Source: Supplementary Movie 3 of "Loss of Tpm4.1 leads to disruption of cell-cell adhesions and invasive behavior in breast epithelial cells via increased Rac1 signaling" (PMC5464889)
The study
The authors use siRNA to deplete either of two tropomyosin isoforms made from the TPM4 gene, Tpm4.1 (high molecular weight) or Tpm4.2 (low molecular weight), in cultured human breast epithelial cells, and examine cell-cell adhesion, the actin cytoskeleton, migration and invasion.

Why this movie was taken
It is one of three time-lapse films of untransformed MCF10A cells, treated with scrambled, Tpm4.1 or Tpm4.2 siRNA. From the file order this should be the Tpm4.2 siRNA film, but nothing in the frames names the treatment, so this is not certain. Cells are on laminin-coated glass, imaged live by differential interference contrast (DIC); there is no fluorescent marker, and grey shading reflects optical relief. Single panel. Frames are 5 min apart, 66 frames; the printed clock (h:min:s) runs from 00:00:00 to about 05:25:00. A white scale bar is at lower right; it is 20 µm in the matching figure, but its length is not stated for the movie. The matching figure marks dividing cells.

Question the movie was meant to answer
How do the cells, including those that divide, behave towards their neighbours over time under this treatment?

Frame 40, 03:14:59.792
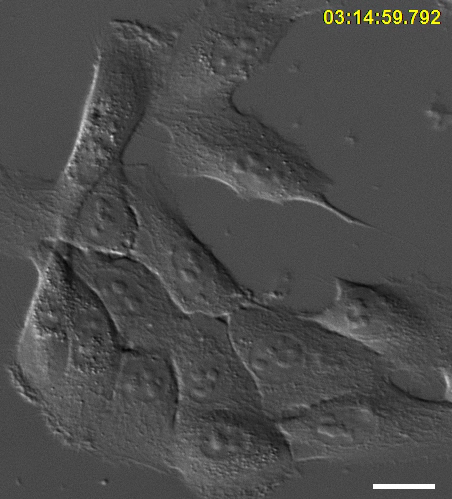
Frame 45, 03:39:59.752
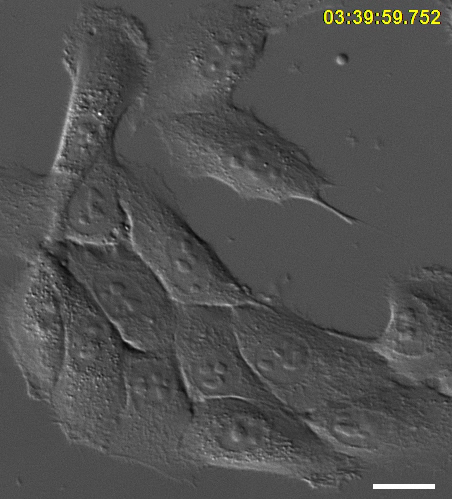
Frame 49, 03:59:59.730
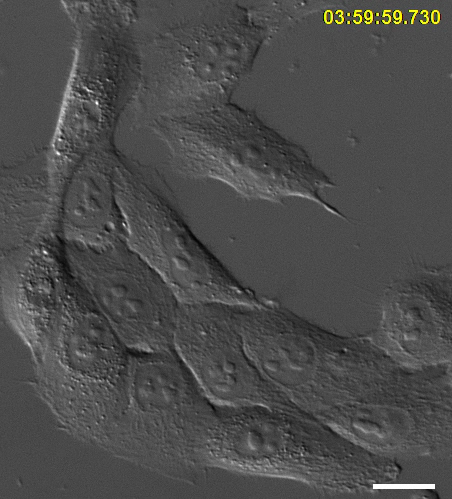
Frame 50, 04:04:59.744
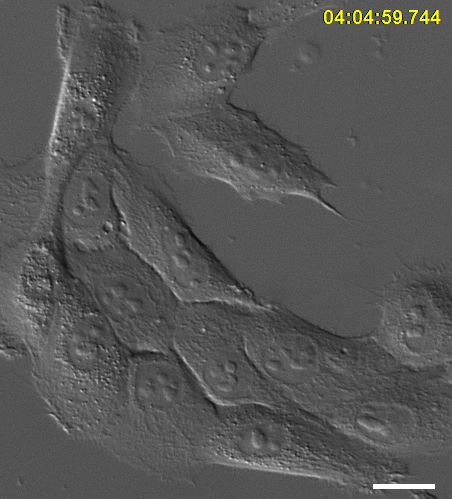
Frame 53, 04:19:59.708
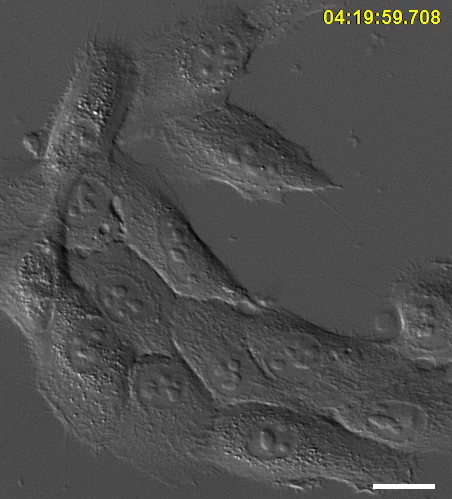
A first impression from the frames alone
A straight daughter-neighbour border turns into a row of regular teeth. Seen in frames: this border is a straight, steep line at 3:15-3:30. It becomes ragged by 3:50, forms a scalloped row of evenly spaced small teeth (clearest at 4:45), and fades by about 5:10. The upper daughter's border with its sister does not become scalloped in this way. The notes mention only that it becomes ragged. Established knowledge: cadherin junctions remodelling under perpendicular pull can become zipper-like, with actin bundles ending at each contact. Inference: the teeth could be such a zipper junction, buckling of a border that has lost tension as the daughter compacts, or a small ruffling edge sliding over the neighbour. These give opposite mechanical readings, so the distinction matters for a tropomyosin depletion.

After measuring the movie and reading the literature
Straight cell border briefly becomes a ragged comb
On one border in one film, the sharp line between a newly divided breast cell and its neighbour becomes scalloped, then for about 15-20 minutes a short row of four to six ridges about 2 µm apart, and then nearly vanishes; one cell's thin edge sliding over the other is the likeliest reading but was not tested.

This concerns one border in one film; no cause could be tested. The film is very probably Tpm4.2-depleted MCF10A cells: the Tpm4.2 row of Figure 3B matches it and its arrows mark these two daughters.

The border under the upper daughter is one steep line until about frame 42. The reader saw it become a row of even teeth. The pixels show three stages. Dark notches form at frames 43-45. At frames 46-54 there are two edges: a bright ridge and, up to about 2.6 µm beneath it, a dark margin with two or three uneven lobes that change every few frames. Only at frames 57-60 is there a comb of four to six parallel oblique ridges, with mean spacing 1.9-2.4 µm. By frames 62-64 the border is nearly flat. Neighbouring structures stay sharp, so focus or encoding is an unlikely cause.

Several measurements went against the claim. With so few ridges, periodicity is near the 90th-95th percentile of random strips. A comb filter found the comb but responded as strongly to granules and straight edges in all three films, and scored the same site nearly as high at frame 22. The border is not unique: its sister's border has shallow scallops, and a fainter ridge row appears on another border at frames 21-25. By eye there is no comb in the scrambled film, but that is not a measured absence; the Tpm4.1 film has too few lasting borders.

Of the reader's three explanations, the sliding lamella fits best, at about even odds. Two edges around a changing pale apron are hard to get from one buckled wall, although the border does shorten by 20-25%. A zipper junction suits the ridged stage better than a smooth flap does. The paper's own data do not choose: after Tpm4.2 siRNA both Rac1 activity and myosin light-chain phosphorylation are about 1.3 times control. Fixed Tpm4.2-siRNA cells show no obvious comb. Overlap, the flap's owner and any tropomyosin link are inference.

The paper's text and the figures viewed do not report the change, and its still series stops at 210 min, before it. The nearest work I opened films IAR-20 cells in DIC: EGF turns thin contacts into overlapping lamellae, then punctate junctions on straight actin fibres. Similar junctional protrusions are known in MDCK and endothelial cells. What remains is a modest new case of a familiar behaviour: a brief ridge row on one border.

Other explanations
(1) Zipper or radial punctate junction under perpendicular pull: 25% as the main process; it could also be the ridged stage of the leading reading. For: parallel ridges crossing the border ~2 µm apart; raised pMLC; radial junctions with straight actin bundles described in IAR lines; dashed or punctate E-cadherin borders in fixed Tpm4.2-siRNA cells in the right half of Fig 8A, although scrambled cells there look similar. Against: the ridges last ~15-20 min, then relief is lost; no visible stretching; no cadherin or actin signal live.
(2) Buckling of a slack border: 15%. For: chord shortens ~20-25% between frames 40 and 58. Against: two lines rather than one at 46-54; the chord is unchanged between 44 and 48 while lobes appear; ridges are elongated and slanted.
(3) Granules or vesicles beside the border: 6%. For: round bodies lie close by, and the matched filter cannot tell the comb from granule rows. Against: ridges are elongated, parallel and confined to the border, while nearby granules look round.
(4) Imaging artefact (focus, DIC shear, encoding): 4%. Against: neighbouring structures stay sharp. DIC shear may exaggerate the common slant.

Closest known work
Nearest: PMC7140442 (opened, keyword passages): EGF on IAR-20 epithelial cells in live DIC; thin contact scars become overlapping lamellae, linear junctions become punctate with straight actin fibres. Same: straight-to-overlapping change within minutes. Differs: acute EGF, many borders, lasting, no tooth spacing, no tropomyosin depletion. What is left as new: one transient, ~2 µm ridge row on one daughter/neighbour border of a settled MCF10A colony.
PMC2779654 (opened): radial E-cadherin junctions in transformed IAR lines; same ridge-like contacts, differs in using fluorescent markers and transformed cells.
PMC10173786 (opened): lamellipodia-like protrusions at MDCK adherens junctions, about 0.8 µm long and wide, Arp2/3-dependent; same kind of structure, smaller.
PMC6119192 (opened): endothelial junction-based lamellipodia, median 6 min, double junction; same two-line geometry, zebrafish endothelium.
PMC11175506 (search opening only): tension-to-buckling transition in histoblasts, analogue for rival 2.
PMC5738342, PMC7815704 (search openings only): endothelial junction-associated intermittent lamellipodia.

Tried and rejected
Dynamic-programming border trace: jumps between the two lines at frames 46-55, so used only to show the border stops being one smooth line, and its tooth counts were discarded because they missed visible ridges. Autocorrelation against 600 random strips: did not separate the comb convincingly from texture. Comb-shaped matched filter over sampled frames of all three films: found the known comb but was dominated by granules, debris and straight edges, and scored the comb site nearly as high at frame 22, so its counts cannot show repetition or absence. Ridge spacing therefore rests on a hand-placed line in frames chosen for their comb; the CV is descriptive. No kymograph: 5-min sampling is too coarse.

